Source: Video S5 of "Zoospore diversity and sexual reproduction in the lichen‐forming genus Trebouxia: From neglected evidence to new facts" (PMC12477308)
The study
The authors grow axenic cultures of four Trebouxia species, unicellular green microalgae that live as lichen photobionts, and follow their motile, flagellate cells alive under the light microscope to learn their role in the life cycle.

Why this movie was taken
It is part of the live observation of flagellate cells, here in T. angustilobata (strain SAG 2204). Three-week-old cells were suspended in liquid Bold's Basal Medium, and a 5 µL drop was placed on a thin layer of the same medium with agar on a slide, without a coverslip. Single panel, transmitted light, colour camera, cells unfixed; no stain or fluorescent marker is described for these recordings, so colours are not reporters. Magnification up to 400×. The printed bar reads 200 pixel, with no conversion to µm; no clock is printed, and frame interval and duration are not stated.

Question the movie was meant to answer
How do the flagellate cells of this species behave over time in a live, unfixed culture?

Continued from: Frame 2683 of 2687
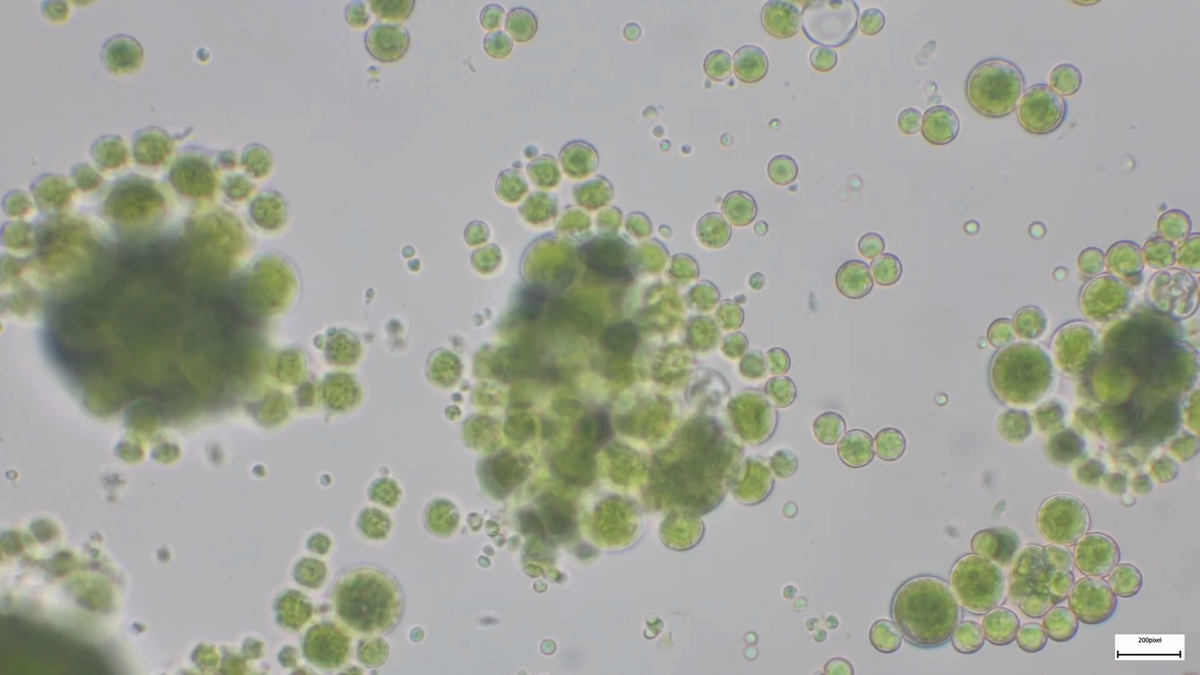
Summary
*Trebouxia angustilobata* shows walled, non-motile spheres, slender flagellate cells swimming among them, and one body that probably completes gamete fusion. Off the upper right flank of the central aggregate, a pale green body with two drawn-out ends and a dark crescent is present from frame 1. It turns to reveal a dark spindle along a rounder lobe (about 480–680 and 920–1080), creeps about two swimmer lengths toward the aggregate and back (400–960), then rounds up between about 1090 and 1140. It keeps slight corners until about 1440 and stays one sphere to the end. Single swimmers follow smooth paths, commonly advancing a body length or more per five frames, against stationary walled cells. They visit aggregates, collide with small spheres (71–76) and pass each other (2036). A few cells stay tethered, turning in place. Contents of a clear-walled sphere churn throughout. The sporangium-like cell never opens. Only frame numbers are available, so true speeds and durations are unknown.

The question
This movie probably shows that some flagellate cells act as gametes. The two-part body covers about one and a half times or more the outline of a typical swimmer, keeps its parts together, loses its tips and becomes a lasting round cell (frames 1–1440 and after), as expected when wall-less gametes fuse. The caption, which the background gives as identical to that of Video S6, calls this a plasmogamic event between gametes that began at their posterior ends, with flagella in opposite directions. The frames support the late, rounding part; the body's opposite tips are compatible with that arrangement, but flagella are not resolved and first contact precedes the recording. One large cell twisting and settling alone would look similar, and nuclear fusion and wall formation are not visible. Most other flagellate cells stay motile and single, and contacts around 71, 1530, 1930, 2036 and 2116 lead to no lasting pair. So these could be zoospores or unpaired gametes. Both sexual and asexual roles have been reported for Trebouxia flagellate cells (PMC12835649).

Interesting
1. The joined body creeps only about 2 pixels per five frames, against about 28 for well-tracked swimmers. Opposed flagella pulling against each other, or flagella being lost, could explain this. The slowness is certain; the cause is a guess. High-speed imaging of flagella through fusion, with a nuclear stain, would test it and would confirm two parents.

2. The contents of the clear sphere on the central aggregate rearrange almost completely within a few frames, at constant focus, while neighbouring walled cells do not change. Unreleased motile cells are a good explanation; small debris jostling in a dead cell is the alternative. The movement is certain, its cause moderately so. Viability staining and continued recording until release would decide.

3. Some flagellate cells stay tethered for long periods: one beneath the left aggregate beside two small pale bodies, and a pear-shaped one off its right flank, joined at the end by a fine thread to a dark companion (2666–2681). Attachment by a flagellum or sticky material could precede settlement or mating. Tethering is fairly certain, its function unknown. Imaging flagella and a cell-wall stain would separate these possibilities.

